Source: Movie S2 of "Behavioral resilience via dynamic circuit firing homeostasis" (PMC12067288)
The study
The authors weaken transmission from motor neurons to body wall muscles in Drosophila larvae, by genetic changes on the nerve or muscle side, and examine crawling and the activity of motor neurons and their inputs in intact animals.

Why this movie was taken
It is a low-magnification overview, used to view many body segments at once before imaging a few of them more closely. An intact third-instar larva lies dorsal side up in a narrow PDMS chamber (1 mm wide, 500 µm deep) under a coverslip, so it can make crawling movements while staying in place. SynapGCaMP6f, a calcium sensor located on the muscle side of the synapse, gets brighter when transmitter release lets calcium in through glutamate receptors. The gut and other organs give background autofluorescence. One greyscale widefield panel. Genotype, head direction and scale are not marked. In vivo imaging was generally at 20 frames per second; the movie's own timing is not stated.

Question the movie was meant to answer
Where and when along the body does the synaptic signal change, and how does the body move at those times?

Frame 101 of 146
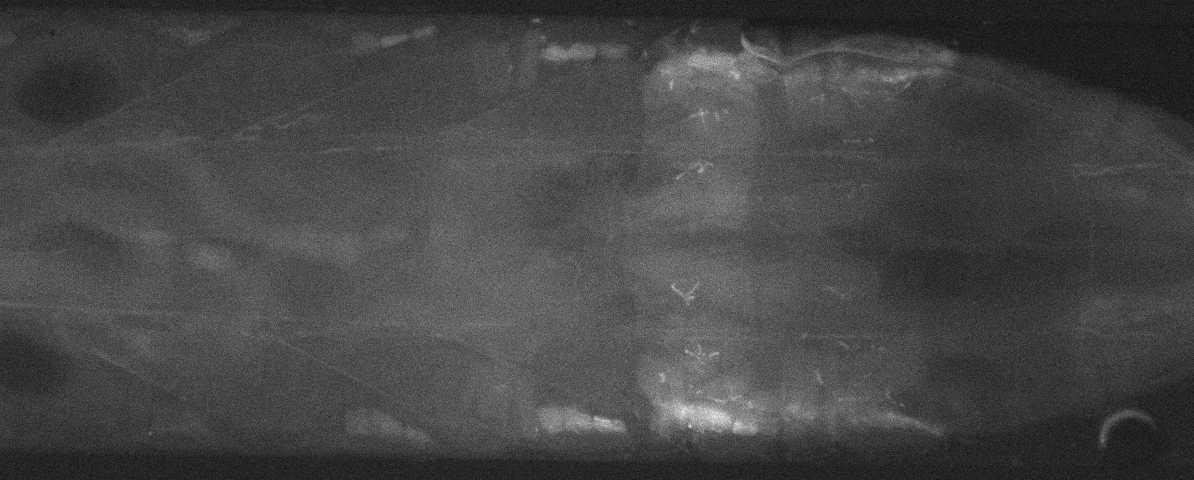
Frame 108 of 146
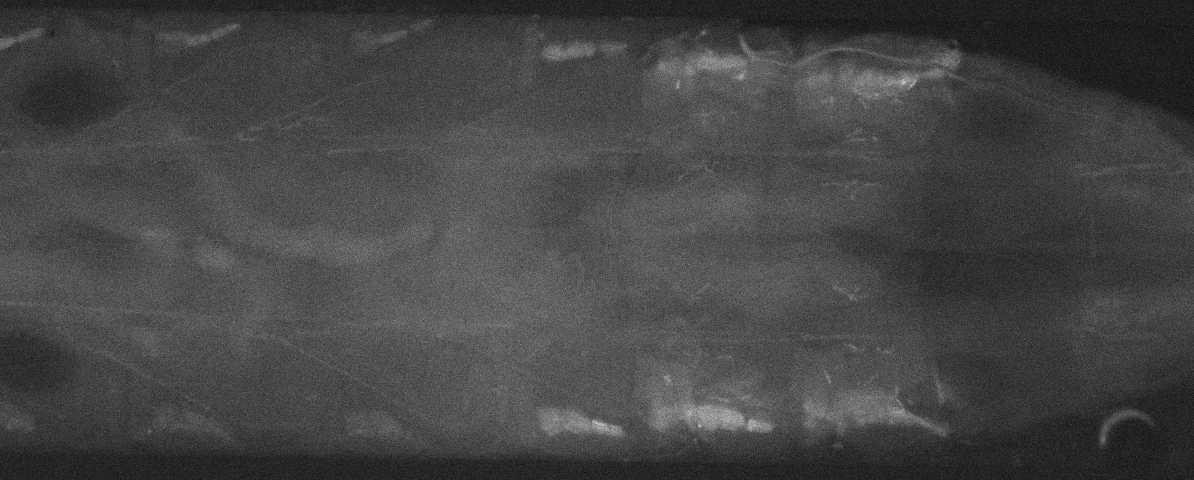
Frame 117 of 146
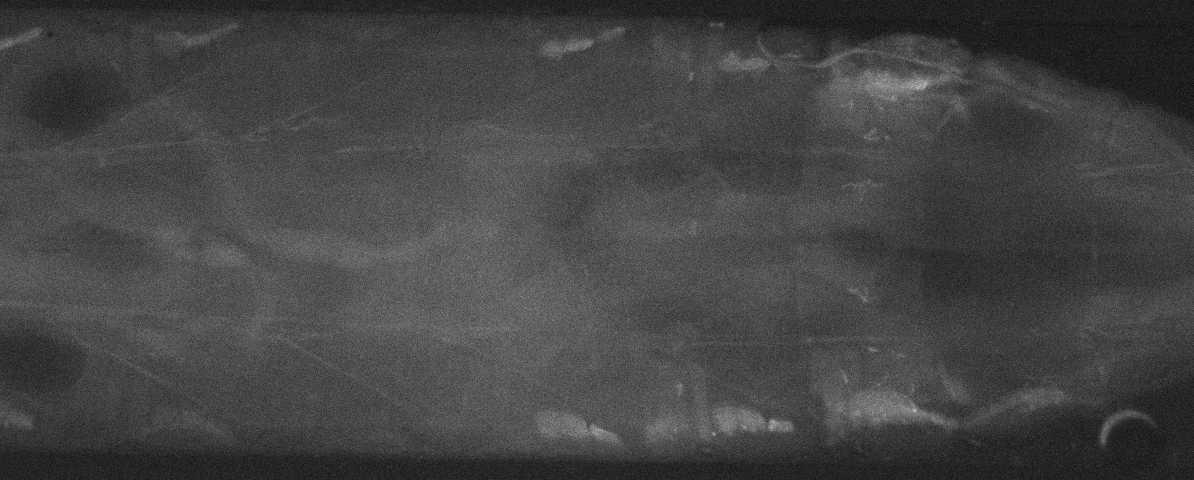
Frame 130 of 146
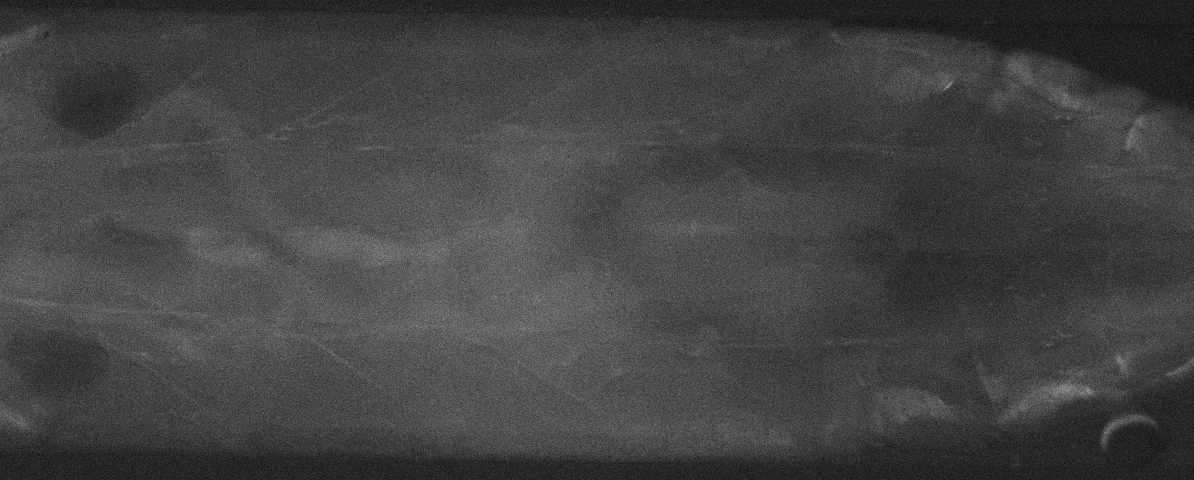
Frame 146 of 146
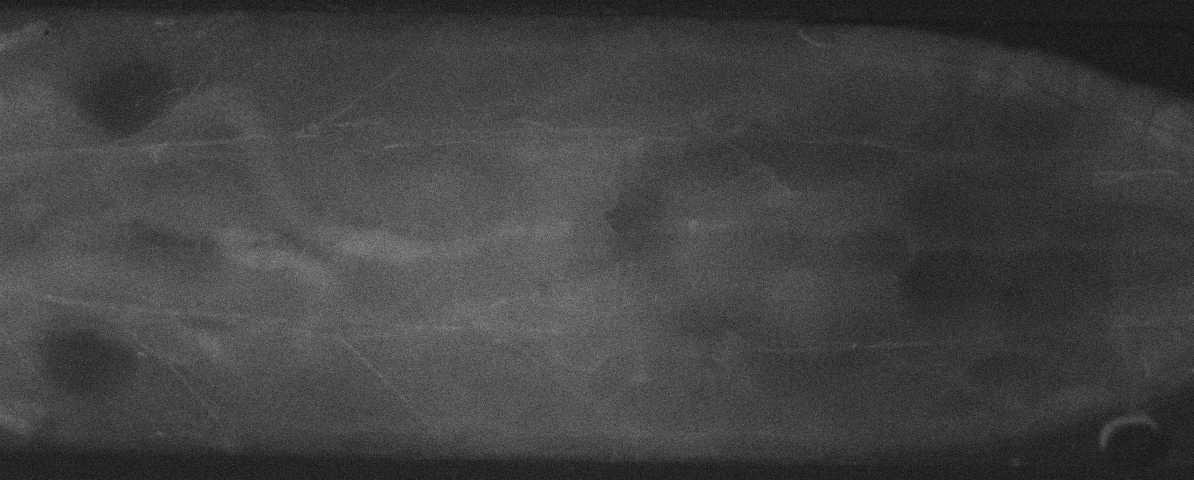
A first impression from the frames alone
Lateral muscles far behind the wave light again, at or near the place they lit during the wave, without dorsal junctions. Seen: the first segment's lateral streaks fade by about frame 79-83, then patches reappear around frames 100-105 at nearly the same place on the flanks, almost together with patches in the segment behind. No dorsal junctions light. The first segment's patches fade by about 130; the rear ones persist to the end. Inference: two bouts of lateral drive in one stride, the second not travelling. It might be synchronous transverse-muscle drive, tail muscles preparing the next stride, or a sign of altered motor output; genotype is unmarked. Synchronous transverse contraction between waves is reported in freely crawling larvae (PMC10409504), but here the front is still moving.

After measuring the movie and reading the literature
Side muscles behind the wave switch on together
In one filmed crawling wave of one fruit fly larva, synaptic signals on both flanks of two rear segments came on nearly together while the wave was still finishing in front; in the better-seen segment they had gone dark after the wave and then lit again.

Three tests this claim needs could not be run: labelling the muscles, seeing the event in further waves, and comparing genotypes. It rests on one wave in one larva; what follows is a description plus a likely reading.

A crawling larva is driven segment by segment from tail to head, long muscles first and side muscles later. Here the dorsolateral signal reaches half-height at frames 10, 23, 41, 62, 80 and 99 in successive segments, about 18 frames apart. The flank streaks' late rise also travels, at about 53, 71-75 and 90 in three segments.

The second lighting is real. It appears at 4 of 4 flank sites in the two rear segments and at 0 of 6 in the three segments ahead. In the first full segment, about A5, the flanks are at baseline by frames 85-90, then climb to 28 (top) and 12 (bottom) grey levels near frames 110-112, with noise about 0.7. The segment behind rises within 1-2 frames, slightly later rather than earlier; it is cut by the frame, so its first bout is poorly seen. Tissue moved under one pixel during the rise, tracheal contrast was steady and no frames repeat. One speck near the flank did gain contrast at frame 108, after half-rise. Dorsal junctions showed only a slight drift.

Blob rows with faint vertical stripes, like the late vertical strips in Movie S3, suggest transverse muscles. Whether the same muscles lit in both bouts is unproven: overlap is about half in A5 and correlation barely beats shifted controls. Published work has transverse muscles last in the wave (PMC6994239) and, in free crawling, LT2 contracting together across A2-A7 between waves (PMC10409504). The bout is best read as a version of that interwave phase. The viscera slide forward just afterwards, which fits but does not show cause.

Against this: A4-A2 do not join, A1 is still active at the start, and the rear segment switches off later than A5. Posterior preparation for a next stride remains a serious rival, though no next wave is seen and waves in this chamber are rare. Altered output is untested.

The first reader's "two bouts, the second not travelling" holds for A5 in this wave. Movie S3 lacks A5-A6 and ends early. The source paper measures dorsal muscles and reports no such event. What is left as new is a localised, early, synaptic example of a known kind.

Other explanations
1. Posterior longitudinal, oblique or ventral muscles preparing the next stride (PMC10409504: A6-A7 longitudinals active between waves; PMC4637366: synchronous posterior activity before waves, sometimes with no wave). For: only the rear segments join; A6 stays on to the end; precedes visceral sliding. Against: A5 dorsal junctions not clearly active; waves in this chamber come at about 0.1-1.1 per minute, and no next wave is seen. Ventral muscles are out of view. About 0.25.
2. Motion or focus artefact. Against: tissue shift under 1 px, static tracheal contrast flat, A4 not rising. For: the speck contrast rise at frame 108; no calcium-insensitive label. About 0.05.
3. Altered output from weakened synapses. Untested: genotype not stated, no control at this scale. It could coexist with either muscle reading; about 0.1 as the main cause.
4. Slow decay of the wave bout: excluded in A5, where signal is at baseline at frames 85-90 before rising.

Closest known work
Nearest: PMC10409504 (opened). Freely crawling third instars, muscle-end tracking: LT2 contracts synchronously in A2-A7, only between waves. Same: a non-travelling lateral bout near the interwave. Left as new: synaptic (postsynaptic calcium) view in a confined larva, restricted to two rear segments, starting while A1 is active, and in A5 preceded by a wave-phase flank bout.
PMC6994239 (opened): transverse muscles 21-23 are last recruited in each segment's wave; matches the first bout; passages read mention no second.
PMC6572865 and PMC4980426 (opened): circuits delaying transverse muscles in the wave; same match.
PMC4637366 (opened): isolated nerve cord; transverse motor neurons follow dorsal ones; synchronous posterior activity at wave start.

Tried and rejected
- Same-muscle tests are inconclusive. Shifted-window correlation: 0.38 and 0.42 against shifted maxima 0.30 and 0.38. Mask overlap with the late-wave patch in A5 is 56% and 46%, and 0% in A6. The tracked filter is also high in the late wave phase (0.64 top, 1.3 bottom at frame 65) but equally at frames 34-60 when other muscles are lit, so it is not specific.
- Tight fixed masks gave low late-wave values (4.4, -2.4), against the same-place claim if taken literally; the tissue had shifted, so "at nearly the same place" is all that holds.
- A3 bottom second-phase rise could not be measured.
- A3 and A2 flanks halve at frames 119-125, close to the A5 top and bottom (120-126), a hint of shared ending; A6 (127-133) goes against it.
- Gut tracking lost lock after frame 125 and was dropped; testis tracking kept.
- Frames 1-6 show no second example, only faint residue.
- Seconds not given: movie timing is unstated.

